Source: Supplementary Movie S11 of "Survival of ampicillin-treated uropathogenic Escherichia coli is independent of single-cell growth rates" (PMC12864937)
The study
The authors grow uropathogenic Escherichia coli (strain CFT073, a clinical isolate) in a microfluidic device, expose it to ampicillin, and follow single cells before, during and after the drug to test how growth state before exposure relates to cell fate.

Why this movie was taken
It is one of a set following chosen cells in different media. Here the medium is M9 minimal medium with glucose plus a 40-fold excess of αMG, a non-metabolizable glucose analogue used to slow growth (label "M9+40X αMG"). Ampicillin (50 µg/ml) flows from 03:50 to 08:50, marked "AMP" in the movie; drug-free medium flows otherwise. Phase contrast (grey) is merged with YFP (green), made by the bacteria from a plasmid; the authors use loss of YFP as the sign of lysis. The large circle is the SU-8 microchamber, the small inner circle a supporting SU-8 pillar. The arrow marks the cell followed. One panel; frames 10 min apart; clock in hours:minutes, 00:00 to 31:50. Scale bar 5 µm.

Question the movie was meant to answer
Does the arrowed cell grow before ampicillin, and what happens to it during and after exposure?

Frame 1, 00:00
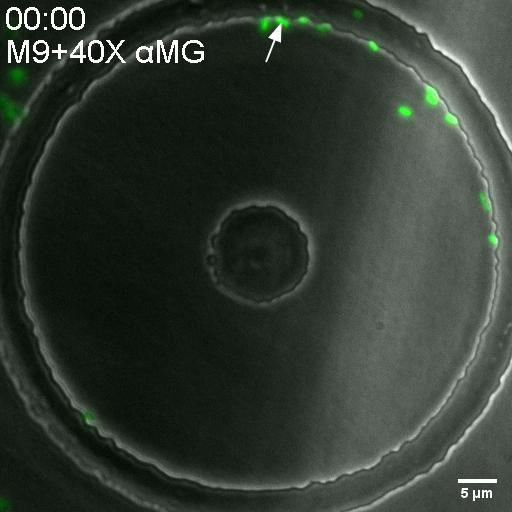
Uropathogenic E. coli sit in a microchamber where flowing medium sets how fast they can grow. The cells import glucose through the phosphotransferase system, which phosphorylates it on entry. αMG uses the same route but its phosphate cannot be metabolized, so a 40-fold excess should starve the cells of usable carbon and, as known from other work, add sugar-phosphate stress. Ampicillin acylates the penicillin-binding proteins that crosslink peptidoglycan. Killing generally scales with growth, because a cell that is expanding its wall while crosslinking is blocked weakens it until turgor bursts it. The experiment asks whether a cell's growth before the drug decides if it lyses, persists or regrows.

No drug is present yet. Roughly ten short cells or small groups, most about 2 µm long, lie sparsely along the chamber wall, and the arrowed cell sits among close neighbours there. Their small size fits slow growth, though one frame cannot measure a growth rate. All retain YFP, so their envelopes are probably intact and holding cytoplasmic protein. Their brightness differs, perhaps through plasmid copy number or expression, but focus could contribute. The next nearly four hours will show whether the arrowed cell elongates or divides before ampicillin arrives.

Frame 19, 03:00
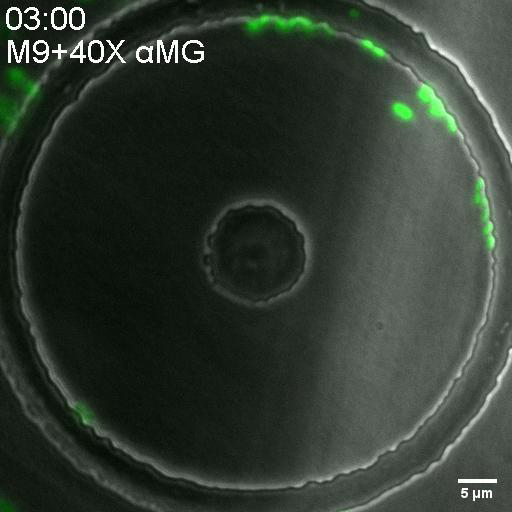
Most αMG-treated cells are growing before ampicillin arrives, but the arrowed cell is not. The analogue therefore restricts carbon use without stopping it: enough glucose probably still gets through the shared transporter to support biosynthesis. The isolated cell off the wall lengthens from about 1.9 to 2.9 µm without dividing. In the arrowed cell's row, the neighbour on one side goes from about 1.6 to 2.6 µm by 02:10 and the one on the other side from 1.5 to 3.1 µm by 02:20, and at 02:50, in sharp focus, each is two short cells. Those cells take two to three hours or more to double, whereas E. coli in plain M9-glucose typically doubles in about one.

Between them the arrowed cell stays a single short rod, 1.9–2.0 µm long at 00:10 and at 02:50, with no septum, while its total YFP stays flat as that of its dividing neighbours rises by half or more. The row becomes nearly continuous because the neighbours lengthen and divide toward it. A cell with the same medium and drug access as its sisters but no net growth is probably arrested physiologically, so it should be inserting little peptidoglycan when the drug comes.

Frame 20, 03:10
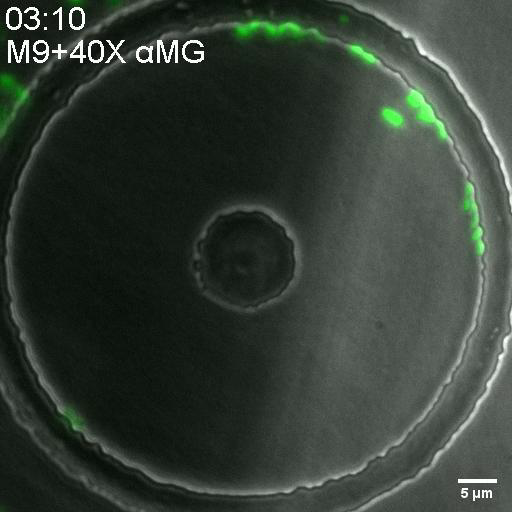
The cells change little over these ten minutes, with no visible division, lysis or detachment. This is expected at their pace: a cell doubling once in two to three hours adds only about 5% of its length in this time. The isolated cell reads about 0.2 µm longer, near 3.2 µm, in the direction of its earlier growth but within what focus can add. It and the wall-attached chains keep their arrangement relative to one another and to the pillar; the chamber shifts with them, so this is stage drift rather than motility.

YFP persists in every group, so the envelopes probably remain intact. The arrowed cell can still be told from its neighbours as one oblique body between the two recently divided pairs, about 2.1 µm long in slightly soft focus, so it is still not growing. Ampicillin is 40 minutes away, and the cells will meet it in two states: most still enlarging slowly and presumably building wall, the arrowed one apparently idle.

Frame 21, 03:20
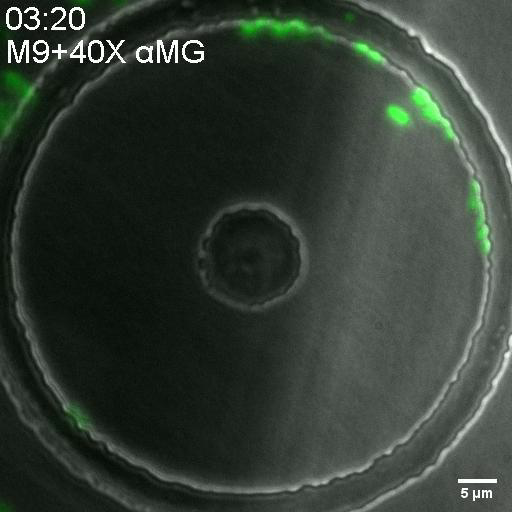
The growing cells change too little in ten minutes to resolve any division, and none lyses, as expected for bacteria whose carbon supply is restricted by αMG. The isolated cell measures about 3.2 µm, essentially its length at 03:10, and keeps its distance from its neighbours; the chain further along the wall keeps its extent.

The one small difference is in the wall group beside the isolated cell. Its middle member, which protruded into the chamber, now lies flatter along the wall, and the notch separating it from the next cell is less distinct. The cell may have pivoted slightly as flow or neighbours pushed on it, but softer focus could blur the notch too, so I would not read it as growth or fusion.

YFP persists in every group, so the cells are probably still intact. The same blur merges the arrowed cell with its neighbours in this frame; nothing in its place is larger than before, so there is still no sign that it has started to grow.

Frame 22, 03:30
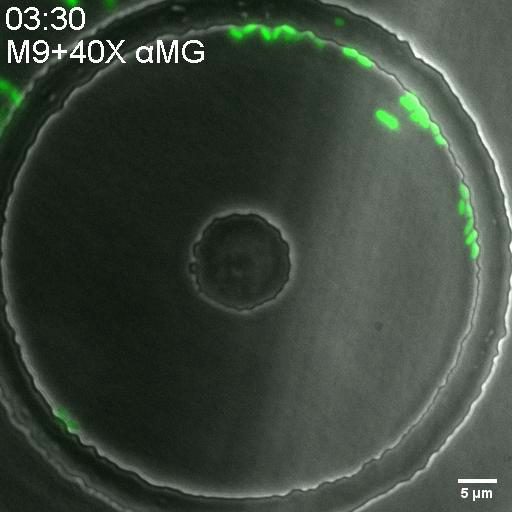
The cells are still intact and slow-growing, with no division or lysis I can assign to these ten minutes. Sharper focus, rather than a biological change, separates cells that had blurred together. The side-wall chain now resolves into about five or six short cells, some overlapping or lying obliquely to the wall, which is what repeated division would leave, not a single elongating filament.

The isolated cell is slimmer because its edges are crisper, yet it measures about 3.4 µm, so it is still lengthening under αMG restriction. In the wall group beside it the middle cell protrudes again and its notch has returned, so the flattening at 03:20 was probably defocus rather than pivoting.

The arrowed cell resolves as a single rod about 2.0 µm long, the size it had at the start. It has tilted so that one end points into the chamber, and forms one arm of a V with a daughter of its dividing neighbour. Growth of the neighbours against it probably turned it, so it is being moved without growing itself. All groups keep YFP, consistent with intact envelopes 20 minutes before ampicillin.

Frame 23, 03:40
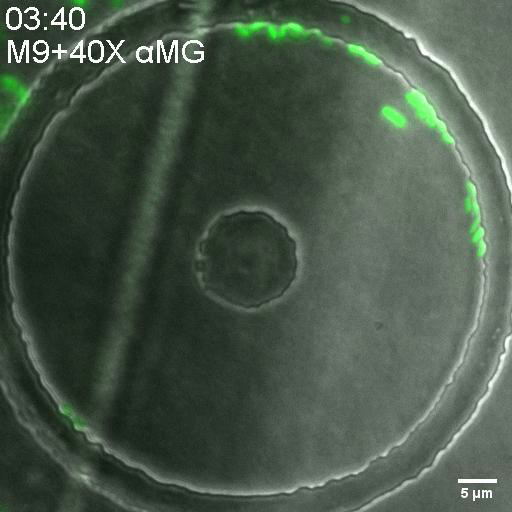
The cells go into the last ten minutes before ampicillin with no division, lysis or detachment I can identify. The side-wall chain keeps its overall extent and its order of short, overlapping cells, which fits bacteria whose biosynthesis is held back by αMG. The isolated cell reads about 3.8 µm; part of the step from 03:30 may be blur, since its fluorescent outline has also broadened, but it continues the steady lengthening since 03:00, so this cell is still enlarging its wall.

Beside it, the middle wall cell again appears flatter and its notch has faded. This shape has come and gone with focus, which argues against growth.

The arrowed cell keeps its oblique pose and its length, about 1.95 µm, so more than three and a half hours have passed without net elongation or division while cells on both sides have divided. YFP persists in every group, so envelopes are probably intact. The broad, diffuse band now crossing the chamber is far wider than a bacterium and extends past the wall, so it is not a filamenting cell.

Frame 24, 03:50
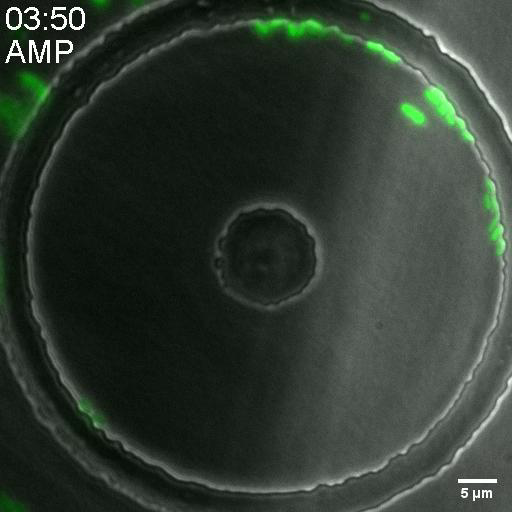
Ampicillin begins to flow now, and the cells show no response yet: none bulges, lyses or loses YFP. That is expected at the start of exposure. The drug must first replace the old medium, cross the outer membrane through porins and acylate the penicillin-binding proteins. The wall then fails only as the cell keeps remodelling it without proper crosslinking, which should be slow in cells restricted by αMG.

The side-wall chain keeps its order of short, overlapping cells, and the wall group beside the isolated cell keeps its members. The isolated cell enters treatment about 3.9 µm long, roughly twice its length at the start, so it has approximately doubled in under four hours and is still building wall as the drug arrives.

The arrowed cell enters it in the opposite state. Its outline is blurred in this frame, but it is still one short body in the same oblique pose, and over the whole drug-free period it has neither lengthened beyond about 2 µm nor divided. If killing simply followed growth, it should be one of the better protected cells in the chamber.

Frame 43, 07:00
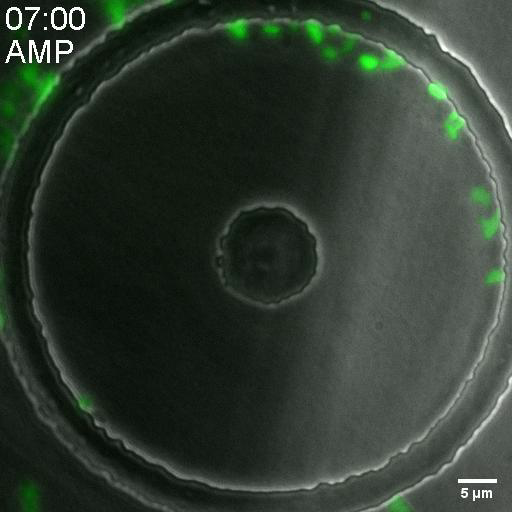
Ampicillin is now breaking down the cell walls, and slow growth does not protect these cells as a group. For about the first hour and a half they keep rod shapes, and the isolated cell still lengthens, from about 3.9 to nearly 5 µm by 05:20, so it adds envelope while crosslinking is presumably blocked. By 05:30 it has collapsed into a lobed, bulging body with its YFP still inside, and between 06:00 and 06:10 the YFP is gone. That sequence fits turgor pushing membrane through a weakened wall, then lysis; in other E. coli, beta-lactams produce the same order of bulge, swelling and rupture, within minutes (PMC8372035).

The wall group beside it loses members between 05:00 and 06:00, and the side-wall chain becomes dim, rounded bodies. In the arrowed cell's row, the flat cell against the wall disappears between 05:10 and 05:20, and the slim cell on its other side dims away by 05:30.

The arrowed cell itself slides against the flat neighbour at 04:30 and overlaps it for about forty minutes; when that neighbour vanishes, a bright compact body of the arrowed cell's size is left. I take it to be the arrowed cell, with some doubt because of the overlap. At 07:00 it is still about 2 µm long with steady YFP, so it has outlasted growing neighbours without swelling.

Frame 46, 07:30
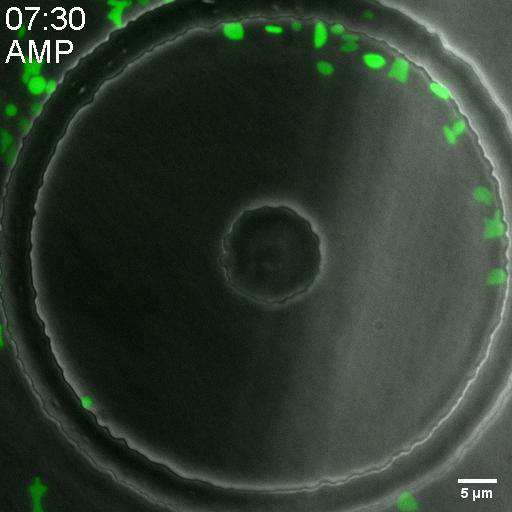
The remaining bacteria are holding on after the earlier lysis: over these thirty minutes no YFP-positive body in the chamber clearly disappears, after more than three and a half hours of ampicillin. These survivors may be remodelling their walls more slowly, so that blocked crosslinking weakens them less, but retained YFP shows only that the envelope still holds protein.

At 07:30 sharper focus separates two kinds of survivor. Most are misshapen: ovals about 3 µm long, a lobed Y-shaped body, and an angular, star-like one on the side wall, shapes that suggest walls no longer enforce a rod, probably with partial spheroplasting. The body I follow as the arrowed cell is instead a clean small rod lying along the wall, about 2.1 by 0.9 µm, nearly the size it had before the drug. A cell that inserts little new wall has little defective wall to deform, so this supports both its identity and its lack of growth. A smaller, faint round body sits beside it.

Between 07:10 and 07:20 one upper cell moves away from the wall, and a neighbouring body becomes more compact and projects inward, perhaps through deformation or loosened attachment.

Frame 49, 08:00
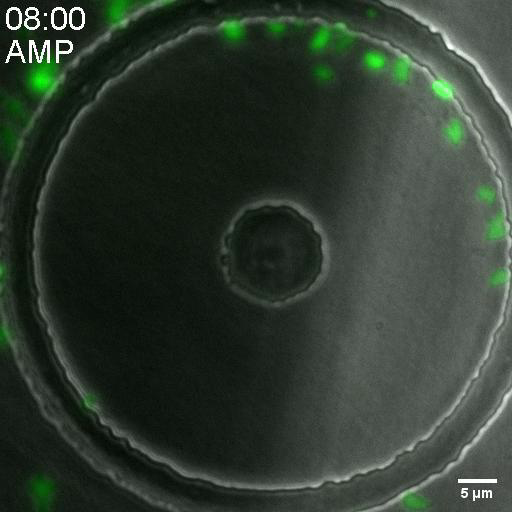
The surviving bacteria mostly hold on through another half hour of ampicillin, now more than four hours in total. Every larger YFP-positive body in the chamber can still be found at 08:00, so none has clearly lysed. This fits a population in which the most vulnerable cells burst earlier. The rest probably remodel their walls too slowly to fail quickly, or already persist with little wall, though neither state shows they can regrow.

One cell may have changed shape. The lobed, Y-shaped body stays recognisable until 07:50, then becomes a single compact oval by 08:00. Its lobes may have drawn in as a wall-deficient cell rounded up, but rotation or blur could look similar.

The arrowed cell stays in place against the wall. Its peak dims and its outline softens, but its total YFP is unchanged, so this is focus and not leakage; the same applies to the small body on the far wall and the faint upper ones. It neither swells nor lengthens, so the drug has so far left no visible mark on it.

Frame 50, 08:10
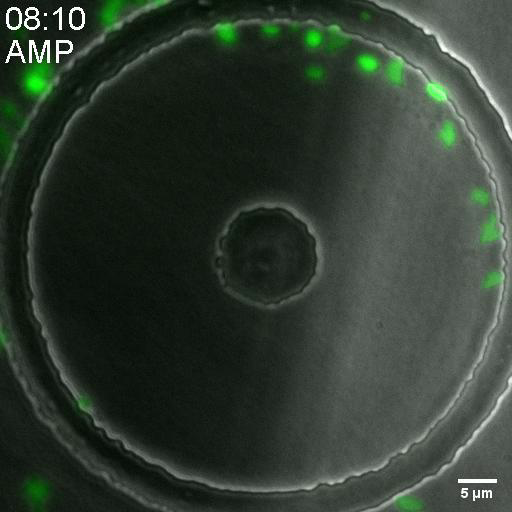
The survivors are still intact after 4 h 20 min of ampicillin: every YFP-positive body inside the chamber at 08:00 is present at 08:10, so none has lysed. The cells keep their spacing along the wall, and the chamber shifts with them. Wall failure has therefore stayed slow since the earlier wave of lysis, probably because these cells now make and cut little peptidoglycan, but growth arrest and death without lysis would look the same here.

The largest side-wall body keeps a roughly triangular outline. A freely floating, wall-less cell would be expected to round up, so this one may retain some stiff wall, adhere to the SU-8, or be two overlapping cells. That tempers my earlier reading of such shapes as partial spheroplasting. One upper cell changes from an oblique oval to a more compact, bright spot, through rounding, tilting or focus.

The arrowed cell remains a small body along the wall, about 2 µm long, with the YFP it had at 07:30, so it is intact but still shows no growth. Drug removal is 40 minutes away.

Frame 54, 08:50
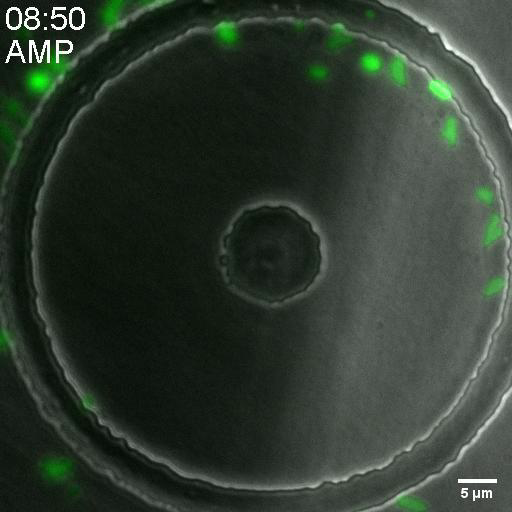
Ampicillin kills the arrowed cell at the very end of its five-hour window. The cell holds its place and its YFP until 08:40, still about 2 µm long, and by 08:50 nothing is left there but background. Loss of all its YFP within ten minutes, after hours of steady signal, fits sudden rupture with cytoplasmic protein spilling into the flow. It gives no warning: unlike the isolated cell it does not bulge first, or does so between frames. No ghost remains in phase contrast, so washout is possible, but it had stayed in one place on the wall for over two hours. A cell that was not growing is therefore probably killed, nearly five hours into exposure. It may still have turned over some peptidoglycan, so that hydrolases cut bonds the blocked transpeptidases could not replace.

A second upper cell, bright and compact, is intact at 08:20 and gone by 08:30, so the quiet period at 08:10 was a lull, and some retained YFP marked only delayed lysis. A fainter, smaller round body next to the arrowed cell's place persists. Most other bodies keep their YFP, including the bright wall oval and the side-wall cells; the triangular one becomes smoother and narrower, perhaps by deforming or turning.

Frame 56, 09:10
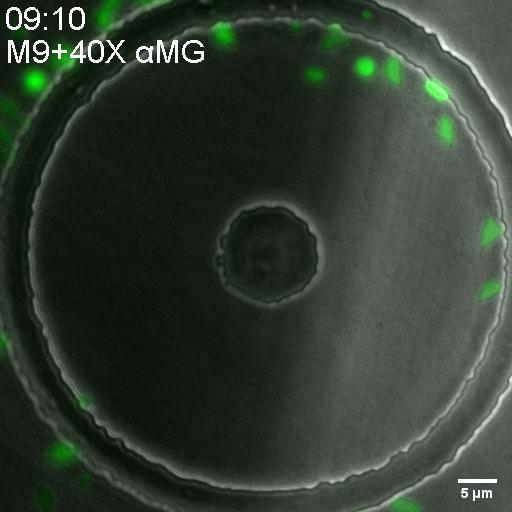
Ampicillin is now being washed out, but its damage outlasts the switch: one side-wall cell, beside the triangular one, still holds YFP at 08:50 and is gone by 09:00. Sudden lysis is likely, though detachment is possible. The penicillin-binding proteins stay acylated after free drug leaves, so recovering crosslinking probably depends mainly on making new enzyme, which should be slow under αMG.

The triangular neighbour becomes a broader wedge over the same ten minutes, perhaps deforming or turning as the adjacent cell was lost, and then holds that shape. The other larger bodies stay in place with YFP. Sharp focus at 09:00 shows a round cell about 2.4 µm across, consistent with a wall too weak to impose a rod, beside ovals and wedges.

The sharp frame also confirms the arrowed cell's loss: its place on the wall holds no YFP, so it was not merely out of focus at 08:50. The small round body that is crisp nearby, about 1.2 µm across, is a different one that sat beside it throughout the last hours of the drug. No surviving cell visibly elongates or divides, as expected so soon.

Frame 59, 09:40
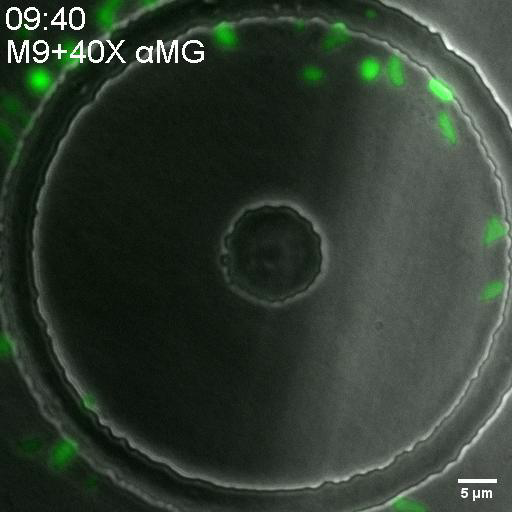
The surviving bacteria are in a quiet phase nearly an hour after drug removal. Every YFP-positive body inside the chamber at 09:10 is still there at 09:40, so lysis has paused, but no cell has clearly resumed growth. Cells repairing their walls and intact cells that will never recover would look alike now.

The clearest change is in the cell just below the bright wall oval. It narrows step by step from a broad diamond into a slimmer, tapered body about 4–5 µm long. It loses width as it gains length and its total YFP is unchanged, so I favour turning or reshaping over growth; a return toward rod form is possible, but a single tapering cell does not show it.

The small oval off the wall shifts almost 1 µm away from its round neighbour, mainly after 09:30, so it is probably only loosely attached. The round cell stays round, and the bright oval and the wedge keep their shapes, giving no sign yet of restored rod-shaped wall synthesis. The arrowed cell is already lost, so these are its unlysed neighbours.

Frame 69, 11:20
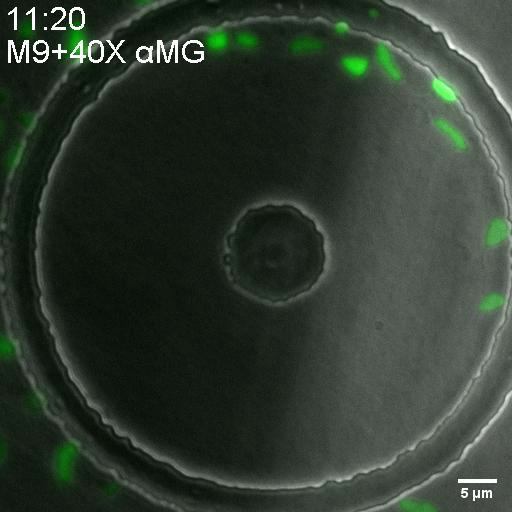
Two survivors are being remodelled into longer, narrower bodies more than two hours after drug removal. The tapered cell below the bright wall oval straightens stepwise into an even rod, from about 4.5 to 5.5 µm, and the oval beside the round cell slims and lengthens from about 4 to 5 µm. Functional penicillin-binding proteins and the MreB-guided machinery that sets rod width could restore such a shape. But the straightening cell narrows as it lengthens and its total YFP barely changes, so it redistributes its existing volume more than it grows. Turning, or drawing out of a soft envelope along the surface, would look the same. Neither cell divides, so this is at most a first hint of recovery.

The response is uneven. The bright oval barely changes. The round cell becomes a wedge and gains about a fifth in YFP, which hints at renewed protein synthesis without rod formation, and the side-wall wedge becomes more oval. Two upper cells slide several micrometres along the wall, probably pushed by flow after weak attachment. The faint far-wall body fades from view by 11:00, through lysis, washout or defocus.

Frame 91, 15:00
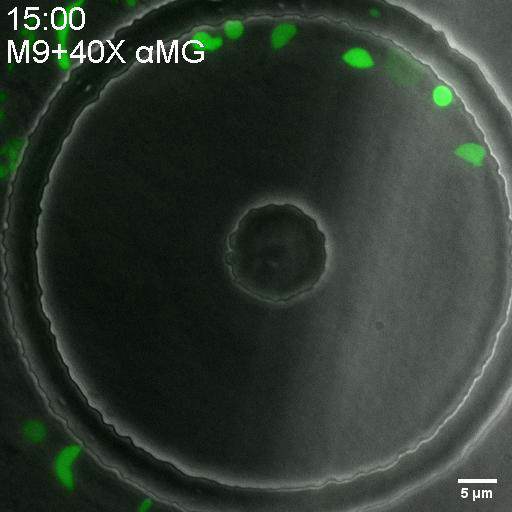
Ampicillin damage is still unfolding hours after washout: neither rod-like survivor sustains a rod. The cell below the bright wall oval stays rod-like until about 12:30. By 13:10 it has a swollen end with a thin tail, and by 13:50 it is a compact oval, as if cytoplasm pushed through a weak patch of wall. The other, beside the bright round-to-wedge cell, keeps strong YFP until 13:30 and by 13:40 is a diffuse patch about 5 µm across, which dims over the next hour or so and persists in sharp focus at 15:00. The abruptness fits an envelope giving way into a swollen ghost that keeps part of its YFP.

The two side-wall cells disappear, one between 11:20 and 11:40 and the other between 12:40 and 13:00, through lysis or washout. The bright oval becomes a sphere about 2.5 µm wide between 14:30 and 14:40 with little change in YFP, probably a wall-deficient cell rounding under turgor, though end-on turning is possible.

Some cells are nevertheless active. The cell below the oval and the bright wedge-shaped one each gain a quarter or more in total YFP, so they are still making protein and enlarging. They grow without restoring a rod, and no cell visibly divides.

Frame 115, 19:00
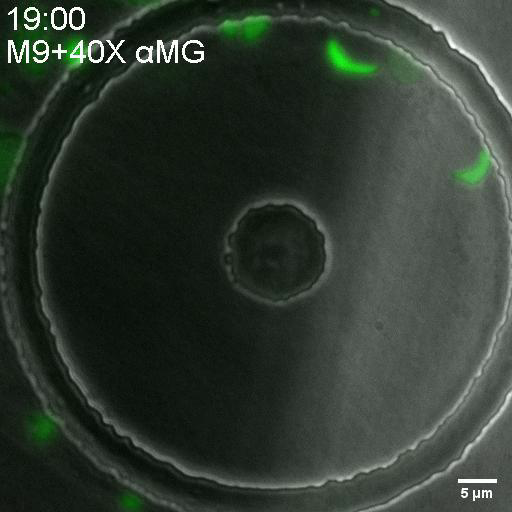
Delayed losses continue six to ten hours after washout, while two survivors in the chamber keep growing without dividing. The bright cell beside the ghost stays oval until about 17:00, then narrows and bends into a crescent about 7 µm end to end by 19:00, against about 4 µm at 15:00. Its total YFP rises by about half, so this is real synthesis and not only a flattened body turning. The side-wall cell compacts by 15:40, then stretches into a crescent about 5 µm across with a smaller YFP gain of about a tenth. Enlargement in bent, changing shapes suggests they add membrane and protein faster than they rebuild an ordered wall. In other E. coli, ampicillin survivors took L-form-like shapes, some crawling like amoebae, before returning to rods (PMC12074638); whether these can is open.

The bright sphere settles against the wall, keeps strong YFP until 17:40, shows only a faint trace at 17:50 and is gone by 18:00, which favours abrupt lysis over detachment. Its YFP had stayed flat, so a cell that was not enlarging also failed. The lobed upper cell shifts inward, then fades by 16:20. The neighbouring oval drifts along the wall until it touches the round one. The ghost stays faint.

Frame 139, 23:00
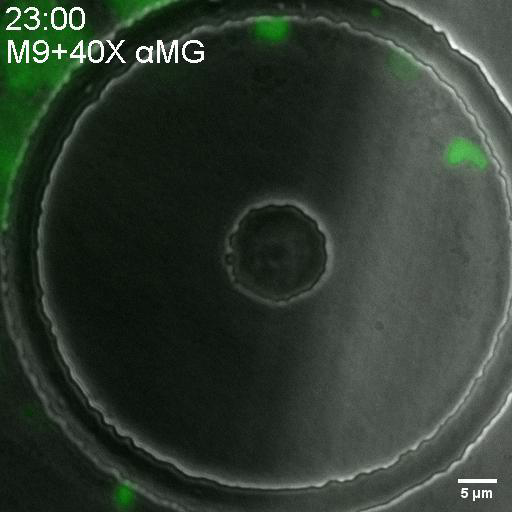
Recovery still fails inside the chamber twelve to fourteen hours after washout, while YFP-positive bacteria expand outside it. The bright crescent shortens by 19:40, bends out again by 20:20, becomes a tapered oval by 21:00 and drifts toward the wall. Its total YFP is then more than twice that at washout, yet it vanishes between 21:30 and 21:40 at full brightness, probably by lysis, though detachment is possible. The side-wall crescent compacts to about 3 µm by 20:20, rounds by 21:00, then stretches into a bent, lobed body over 5 µm long, gaining about a third in YFP and clearly in area. These cells are thus metabolically active and enlarging, but the repeated changes of shape fit a soft, poorly walled envelope rather than rod-shaped wall synthesis, and neither divides.

Of the two upper cells, the smaller is lost between 21:00 and 21:40; the other stays compact. The ghost persists faintly. Outside, patchy YFP merges into a broad sheet along the chamber, so some cells there probably regained division, although incoming cells could contribute. If so, the medium permits growth, and the chamber cells are probably limited by their own damage.

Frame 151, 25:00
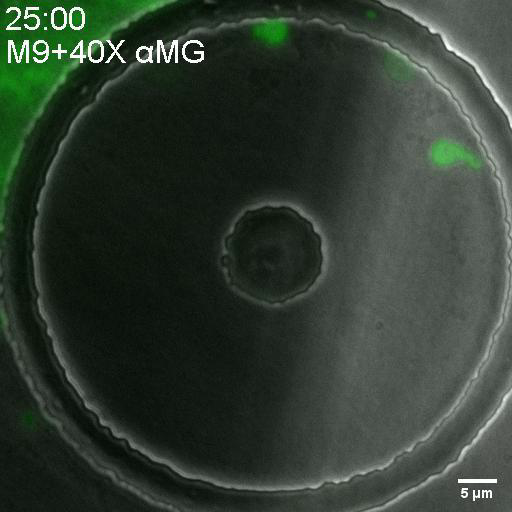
The two remaining bright survivors in the chamber keep their YFP more than sixteen hours after washout, but neither divides. The side-wall cell extends from just over 5 to about 6 µm, mostly by 23:30, then polarises into a tadpole shape: the end facing the chamber becomes a bulb over 3 µm wide while the tail toward the wall thins. Its total YFP has levelled off at about twice its value at washout, so it is now redistributing material it made earlier rather than growing much. Cytoplasm is probably pushed into a locally weak envelope, and an earlier survivor took a similar form before compacting. The upper cell stays in place and still gains YFP slowly; sharper focus at 24:00 suggests a small side lobe. The ghost remains faint and swollen.

Outside, an isolated bright cell below the chamber is lost between 23:50 and 24:00, leaving a brief faint patch that suggests lysis. Meanwhile the YFP sheet grows denser, and at 24:00 it resolves into packed, elongated cells. This strengthens the case that some bacteria outside regained growth, though incoming cells remain possible.

